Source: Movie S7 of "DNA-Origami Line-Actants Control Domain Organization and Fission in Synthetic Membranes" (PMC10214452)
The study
The authors make giant unilamellar lipid vesicles (synthetic, no cells) whose membrane separates into liquid-ordered (Lo) and liquid-disordered (Ld) domains. They add DNA-origami tiles carrying cholesterol and tocopherol anchors, designed to sit at the boundary between the two phases, and test what the tiles do to the domains and to vesicle shape.

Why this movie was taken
It follows one representative tile-decorated vesicle in a hyper-osmotic outer solution (about 1.28 times the internal osmolarity, which gives the membrane excess area). A DNA "fuel" strand, designed to detach the cholesterol anchors from the tiles, was added about 90 min before filming began. Single panel: confocal fluorescence overlaid on bright-field. Red is TexasRed-DHPE, a lipid dye that labels the Ld phase; Lo is not labelled by it. The printed clock gives seconds since the start of acquisition, from 0 to about 739 s over 200 frames (about 3.7 s apart). Scale bar 10 µm.

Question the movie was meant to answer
After fuel addition, do the vesicle's shape and its membrane domains change over time, and if so, where and how?

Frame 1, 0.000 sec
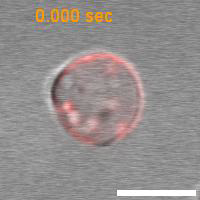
This giant vesicle is a closed lipid bilayer with no cell machinery, so its shape and domain pattern follow from membrane mechanics. Its lipids have separated into Lo and Ld phases, and each boundary between them costs energy (line tension). In such membranes, line tension normally makes domains fuse, and where there is spare area it can make a domain bulge and bud, because a narrower neck shortens the boundary. The hyperosmotic medium supplies that spare area by drawing water out. Tiles with both anchors should sit at the boundary and probably lower its cost. Fuel should strip the cholesterol anchors, leaving tocopherol, which favours Ld in related DNA constructs [PMC12635962], so the tiles would leave the boundary and line tension could recover. The tiles are not visible here, so their position must be inferred.

About 90 min after fuel, the vesicle is still one nearly round body, roughly 11 µm across, with no necked bud. TexasRed-DHPE marks Ld around most of the rim but is missing from an arc on the left flank and a shorter one at the base, probably separate Lo domains. The left arc stands out from the circle by somewhat under 1 µm, perhaps an early bulge. Bright Ld-rich patches inside the outline may be internal membrane or domains on out-of-focus surface.

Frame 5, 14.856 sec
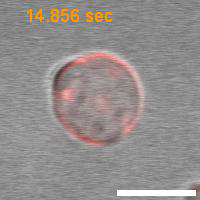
The vesicle's membrane is behaving as a two-dimensional fluid: its domains drift over about 15 s, while the body stays near 11 µm wide and forms no necked bud. The dye-poor arc, probably Lo, shifts from the left flank toward the upper left, while the one at the base slides toward the lower right. Turning the vesicle in the image plane would carry them the same way around the rim, so independent domain drift, or rolling out of that plane, fits better.

The bright Ld-rich patch beside the left arc moves up with it. Its paler lower neighbour first draws close, and by 15 s only one compact patch remains. They may have fused, as line tension would favour, but one could simply have left focus. The Lo arc keeps the same shallow bulge as it drifts, so the suspected budding has not progressed. This motion alone does not show that fuel has raised line tension.

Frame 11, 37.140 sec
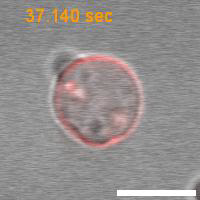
The vesicle now carries a bud at the upper left, where the dye-poor arc had drifted. Until about 26 s this arc only shortens along a smooth outline. By 30 s a rounded bulge roughly 3 µm wide stands outside it, lacks TexasRed-DHPE and is therefore probably Lo, while Ld membrane runs almost continuously beneath it. This is the shape expected when line tension pulls a boundary into a narrower neck, spending the osmotically supplied spare area. The flattened lower-left flank also suggests a slack membrane. The jump within one frame fits rapid budding, but an existing bud rolling into profile could look similar. The bud stays attached through 37 s, and neither a sealed neck nor release is shown.

The base's Lo gap closes in this plane by about 26 s, probably because that domain drifted out of focus. The compact bright patch becomes two-lobed again, which weakens my earlier suggestion of fusion. Tile loss from the boundary remains inferred.

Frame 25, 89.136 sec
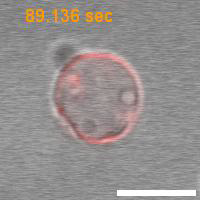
The vesicle keeps its bud for the whole interval, so budding here has reached a lasting attached state rather than a passing fluctuation. The bud stays about 3 µm wide and free of TexasRed-DHPE, consistent with Lo, while dyed Ld membrane continues beneath it. By 89 s it stands slightly farther out and looks rounder, which could mean a narrower neck or only a turn into clearer profile; it does not detach. The body still has spare area: its lower-left flank goes from flattened to slightly indented by 82 to 89 s, as a slack membrane would.

The two bright Ld-rich bodies turn about each other without merging, passing from side by side at 56 s to nearly stacked at 82 s, so they are probably linked small vesicles or buds rather than flat domains. A rounded, dye-poor body about 2 µm wide becomes distinct near the right flank by 71 s and persists. It could be another Lo bud seen face-on, or an internal vesicle entering focus.

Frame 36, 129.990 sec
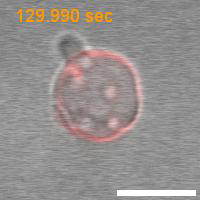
The bud stays attached and about 3 µm wide, without TexasRed-DHPE, as Ld membrane continues beneath it. Its tip moves from about 2.9 to 3.6 µm beyond the rim at constant width, so it is standing out further without growing, as a tightening neck or a turn into profile would do. It creeps along the rim toward the top, so its base still slides in a fluid bilayer; no release is evident. The body remains slack: the lower-left flank is flattened or dented through about 122 s, then rounds out by 130 s. Meanwhile an inward kink climbs from the lower right to the middle of the right flank by 122 to 126 s. Strongly dyed membrane at the kink adjoins a dimmer arc below it, so this may be a domain boundary rather than slack alone.

The dye-poor body near the right flank shifts about 1.5 µm upward between 115 and 122 s, while a second, faintly dyed body drifts toward the centre. By 130 s four small bodies are distinct. They could be vesicles diffusing in the lumen, or buds sliding on the membrane facing the viewer; focus changes prevent counting new ones. The bright Ld-rich pair instead stays together and edges toward the bud, perhaps tethered near its base.

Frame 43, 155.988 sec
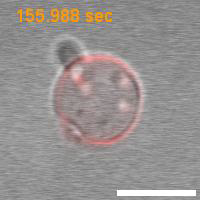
The vesicle now shows a second outward body on its lower-left flank, while the first bud stays attached, about 3 µm wide and free of TexasRed-DHPE. At 130 s this flank has a doubled contour; a shallow bulge stands out by 137 s, then shifts downward and by 149 to 156 s forms a lens about 4 µm long, with a distinct membrane edge between it and the lumen. Its outer edge carries faint dye, so unlike the first bud it includes Ld lipid, perhaps as a mixed bulge, a fold of spare membrane or an adhering vesicle. My earlier "dents" here may partly have been its inner edge. Elsewhere the outline rounds up, so slack may be collecting locally.

The dye-poor body near the base sharpens to about 2 µm at 137 s, then disappears by 149 s, probably by leaving focus; it coexists with the bulge, so it did not simply become it. Two dyed bodies move separately toward the right flank. The Ld-rich pair instead lines up with a paler body near the bud's base as a chain, which supports tethering.

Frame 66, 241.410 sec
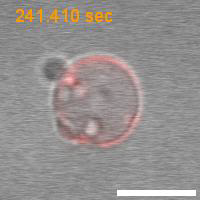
The vesicle now shows a second dye-poor domain, on its right flank, while the first bud stands farther out. From about 160 s an arc of this flank lacks TexasRed-DHPE between abrupt ends and curves more sharply than the neighbouring rim. A kink marks where dyed Ld membrane resumes below it, clearest from 182 to 212 s. This is probably an Lo domain doming gently, as line tension would favour. Dye is dimmer on both flanks than at top and base, perhaps from polarised excitation, so the abrupt edge and kink matter more than dimness. The flank rounds off again by 241 s.

The first bud stays about 3 µm wide without dye. By 200 to 211 s it is a nearly complete sphere with a visibly narrower base, its tip about 4 µm beyond the rim. Constriction of the Lo/Ld boundary would do this, though tilting into profile would look similar. After about 215 s it swings down the left flank, so its earlier creep toward the top was not directed. The brightest Ld-rich body follows its base throughout, strengthening the case for a link at the neck. A paler neighbour separates by 185 s, so the earlier chain was partly chance.

The lower-left lens broadens and becomes nearly flush, keeping an inner edge and forming no neck.

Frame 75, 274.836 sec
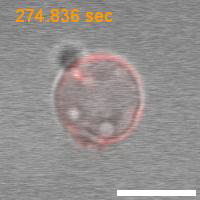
The vesicle's bud and its lower-left bulge slide apart along the rim, which in-plane rotation of the whole vesicle cannot explain; their bases probably move independently through fluid bilayer. The bud dips slightly at 245 s, then climbs back toward the top, still about 3 µm wide and without TexasRed-DHPE, while the bulge travels to the base and stands out again by 260 s. It keeps dye on its outer edge and forms no neck, so spare area seems to be relocating rather than feeding a second bud.

From about 260 s the bud again overlaps the rim. That weakens my earlier reading of a narrowing neck, since tilt alone could alternate these views.

The bright Ld-rich body still follows the bud's base, and a paler dyed companion swings around it without fusing, as a tethered vesicle might. The dye-poor body on the left flank instead drifts downward on its own. No release or new budding is evident.

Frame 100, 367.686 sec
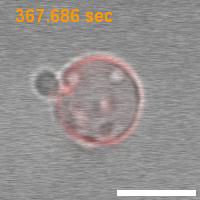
The vesicle's second dye-poor domain domes outward again on the upper right flank. From about 323 to 334 s an arc there lacks TexasRed-DHPE and bulges, with kinks where dyed Ld rim resumes at its ends. By 342 s the outline is smoother although the arc stays dye-poor, so a probable Lo domain has bent outward and relaxed without forming a neck.

The first bud now connects through so narrow a contact that it looks almost like a separate sphere, yet it stays attached. It climbs closest to the top at about 312 s, then its base slides roughly 4 µm down to the left flank by 368 s, standing clear of the rim. It remains about 3 µm wide and largely free of dye, so it has not visibly grown. A constricted Lo/Ld neck fits, but the bud has alternated between such views before, so tilt remains possible. The bright Ld-rich body moves with its base throughout, with dye reaching the junction, which favours a physical link at the neck.

The lower-left bulge, a clear lens at 338 s, flattens by 353 s and is a thin pale fringe sliding toward the base by 368 s. Its spare membrane may be spreading out or rolling out of focus; the bud's constant width argues against large transfer there.

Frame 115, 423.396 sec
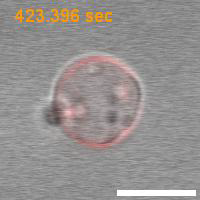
The vesicle keeps its bud, which rolls from clear profile into a view partly across the rim. Its base slides about 3.3 µm down the left flank by 405 s, climbs back by nearly 1.5 µm at about 412 s, then dips again, a reversal that suggests passive wandering in fluid bilayer. The sphere standing clear at 368 s becomes a darker, blurred cap from about 386 s. Tilt or defocus explains this better than reabsorption, so the very narrow contact seen earlier was at least partly a matter of viewing angle. The bud still shows no clear TexasRed-DHPE.

The bright Ld-rich body follows the base through the reversal too, the strongest sign yet of a link at the neck. A paler companion lies inward of it, moves above it at 394 to 405 s, then returns inward without a clear merger, like a small vesicle pivoting on a tether.

The former lower-left bulge shows as a low pale cap outside the dyed rim at the base from 371 s and is lost by about 390 s, flattening or leaving focus. The right flank stays dye-poor and is intermittently angular, so its probable Lo domain still bends outward slightly.

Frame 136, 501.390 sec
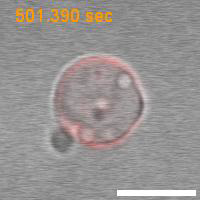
The vesicle keeps its bud, whose base slides about 3 µm from the left flank to the lower left by 487 s, then edges back. Between about 449 and 460 s the bud turns from a blurred cap back into a clear sphere, still about 3 µm wide and without clear TexasRed-DHPE. This supports tilt, not reabsorption, as the cause of the earlier change. Its narrow contact persists through 501 s, as expected of a constricted Lo/Ld neck, with no growth or release.

The Ld-rich body stays compact at the base until about 475 s, then by 501 s spreads into a dyed band continuous with the rim beside the neck. It may therefore be folded Ld membrane of the parent rather than the tethered vesicle I favoured, though fusion or a changed view could look alike. The adjacent rim flattens inward with a distinct inner edge, so the membrane there is still slack.

The right flank stays dye-poor and becomes pointed by 501 s, with dyed rim resuming below the point. Its probable Lo domain is therefore doming outward again, more sharply than before, as line tension would favour where spare area is available. Pale and dark bodies in the interior drift without following the bud.

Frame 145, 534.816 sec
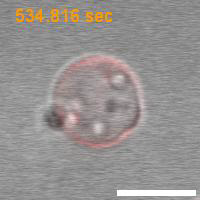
The vesicle's second dye-poor domain keeps doming outward and slides down the right flank. The point seen at 501 s becomes a rounded bulge without TexasRed-DHPE, and a sharp inward kink at the lower right, clearest from 509 to 527 s, marks where dyed Ld rim resumes. Bending concentrated at the phase boundary is what line tension should produce, and the base remains wide, so no neck forms.

The first bud keeps its attachment as its base slides back up the lower-left flank by roughly 2 µm, mostly between 505 and 516 s, and then lingers, another reversal that suits passive wandering in fluid bilayer. The bud still lacks clear dye, consistent with Lo. By 535 s it is a darker, smaller-looking cap against the rim, probably tilted again rather than reabsorbed.

The dyed band at the neck shortens as the bud climbs, and by 512 s a compact Ld-rich body sits there again, with a paler dyed one inward of it; by 535 s a pale body lies above it instead. This weakens my suggestion of folded parent membrane and favours a separate body linked near the neck, seen from another angle. The inward flattening beside the bud disappears by 512 s.

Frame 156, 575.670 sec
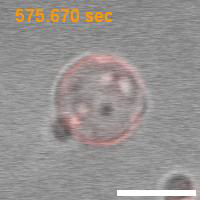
The vesicle holds its attached bud for another 40 s, so the budded state persists without release or regrowth. The bud's base slides roughly 1.5 µm along the rim toward the lower left, more passive wandering in a fluid bilayer. It remains a dark, blurred cap without clear TexasRed-DHPE, so it is probably still Lo and tilted or out of focus. The compact Ld-rich body follows the base again, with a paler one inward, further support for a link at the neck.

The dye-poor bulge on the lower right flank, with its kink against the Ld rim, lasts through about 553 s. It then loses contrast, and by 568 s the dyed contour there looks round. By 576 s a faint, dye-poor edge stands just outside that contour. The probable Lo dome has therefore not clearly flattened; it more likely rocked out of focus and is coming back into profile, and it still shows no neck.

The pale body near the base fades by 568 s, probably by leaving focus. A separate vesicle drifts in from outside; it was not shed here.

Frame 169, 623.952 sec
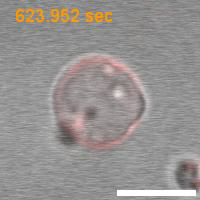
The vesicle's second dye-poor domain returns to clear profile on the right flank as one of its strongest domes so far. From 583 s an arc without TexasRed-DHPE forms this flank, roughly 3 to 4 µm long by 624 s. It curves more sharply than the dyed rim, and at 609 s the contour is clearly kinked inward where Ld membrane resumes below it. A bend at the phase boundary is what line tension should produce when spare area lets an Lo domain dome outward. The kink then softens and the flank stays pointed, so this is a partial bulge with a wide base, not a necked bud. Its fading around 568 s was probably a change of focus, because the same kind of dome stands on the same flank before and after.

The first bud remains attached, alternating between a clear sphere at 601 and 616 s and a blurred cap by 624 s, as tilting or defocus would produce. The Ld-rich body stays at its base, while a paler companion comes and goes. Recovered line tension after tile loss could drive the dome, but the tiles are not visible.

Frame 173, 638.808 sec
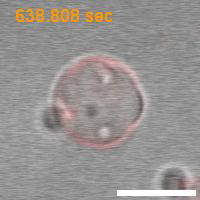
The vesicle's second Lo domain relaxes instead of budding. The right flank is pointed and kinked at 624 to 631 s, then softens, and by 639 s it is a smoothly rounded arc roughly 4 µm long that still lacks TexasRed-DHPE. The domain therefore persists while its dome flattens, so spare area or line tension was probably not enough to close a neck here. A tilt of the domain could also soften its profile, but the whole outline rounds up too, which suggests membrane shifting elsewhere.

The first bud stays attached and climbs about 2.5 µm along the lower-left flank, turning from a blurred cap into a clearer sphere by 635 to 639 s, as tilt would produce. The Ld-rich body moves with its base and extends a paler limb along the inner rim, again supporting a link at the neck. The dark body nearby hardly moves, so it is not tied to the bud. A pale body near the base sharpens, probably entering focus.

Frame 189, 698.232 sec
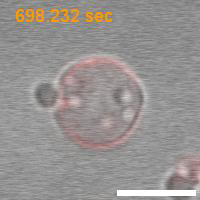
The vesicle's second Lo domain, on the right flank, domes outward once more and then relaxes, so its flattening at 639 s was temporary. The arc without TexasRed-DHPE is strongly bulged by 657 s, with a kink against the dyed rim below it, and by 680 s bulges with a clear notch where dyed Ld rim resumes above it. It softens by 687 s and is smoothly rounded at 698 s, still dye-poor. This reversible doming suggests line tension and bending cost are nearly balanced with little spare area available locally, although rocking of the domain out of the focal plane could contribute.

The first bud stays attached and climbs about 3 µm up the left flank. It stands clear as a sphere about 3 µm wide by 657 s, overlaps the rim at 687 s, then stands clear again, so tilt still explains the apparent neck changes. By 698 s the rim curves inward around its base, where the Ld-rich body remains, consistent with a constricted, linked neck. The dark interior body crosses toward the right flank independently.

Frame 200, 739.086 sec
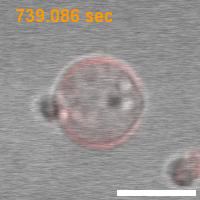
The vesicle's second Lo domain keeps doming and relaxing without closing a neck. Its dye-poor arc on the right flank becomes pointed by 713 s, rounds off by 724 s, bulges again as a smaller cap at 731 s and is smooth by 739 s. Repeated reversal suggests shape fluctuations near a budding threshold, with too little spare area or line tension to complete it, though rocking through focus may add to the effect.

The first bud climbs about 1 µm until 720 s, then slides back roughly 3 µm by 739 s, passing from clear sphere to blurred cap against the rim, probably by tilting. The Ld-rich body follows its base both ways, again supporting a link at the neck.

The movie therefore ends with one lasting, attached Lo bud, first seen near 30 s, and one unstable dome. Both fit recovered line tension after fuel removed tiles from the boundary, but neither tile loss nor fuel dependence is shown here.

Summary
A giant vesicle's shape follows from membrane mechanics: Lo/Ld boundaries cost energy (line tension), and a domain with spare area can lower that cost by bulging until its boundary becomes a narrow neck. Hyperosmotic medium supplies the area; tiles at the boundary should lower the cost, and fuel should remove them. At 0 s the vesicle is nearly round, about 11 µm wide, with dye-poor, probably Lo, arcs on the left flank and base; the left one already bulges slightly. By 30 s a bud about 3 µm wide, lacking TexasRed-DHPE, stands outside the upper left. Its tip moves from about 2 to 4 µm beyond the rim by 200 s at constant width, then the view alternates. It persists to 739 s without growth or release, while its base wanders back and forth along the left side, as expected in fluid bilayer. Later changes in its apparent neck width are mostly tilt. A partly dyed bulge on the lower-left flank appears around 137 s, flattens and slides to the base by 368 s, and is lost by about 390 s. A second dye-poor domain on the right flank domes gently at 160 to 212 s and 323 to 334 s. It domes most strongly from about 500 to 680 s, without forming a neck.

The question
Partly answered. Both shape and domains change: a dye-poor domain at the upper left is replaced by a protruding bud between 26 and 30 s, which stays attached (130, 368, 576 and 739 s). Its narrow contact is clearest at 200 to 211 s and 353 to 368 s. The right-flank domain only domes reversibly (182, 334, 527, 609, 680 and 731 s). Lo identity is inferred from missing dye, and the 30 s jump could be an existing bud rolling into view. The movie cannot show that fuel caused the budding: tiles are invisible, filming starts 90 min after fuel, and there is no pre-fuel or no-fuel comparison. Fission is not seen.

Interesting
First, a bright Ld-rich body follows the bud's base through every reversal: it lies within 30° of the bud around the rim in about 98% of the frames with a bud. It may be a vesicle or membrane fold linked at the neck. I am confident of the association, unsure of its structure. Fast z-stacks and photobleaching recovery would test whether it is continuous with the rim.

Second, the two domains reach different states. One becomes a sphere on a narrow contact, like the closed boundary necks predicted for two-domain vesicles [PMC10784401]; the other domes repeatedly for almost ten minutes but never necks, perhaps because line tension nearly balances bending and membrane tension. Confidence is moderate, since rocking could mimic some of the reversals. Three-dimensional imaging with stepped osmolarity would test it.

Third, the area budget looks incomplete. If initially spherical, a vesicle equilibrated at 1.28 times osmolarity should have roughly 18% excess area; a round body with this bud accounts for only about 6%. Internal bodies, tubes or out-of-focus buds might hold the rest. Confidence is low, as the starting shape is unknown. Volume imaging before and after the osmotic shift, with an Lo dye, would test it.

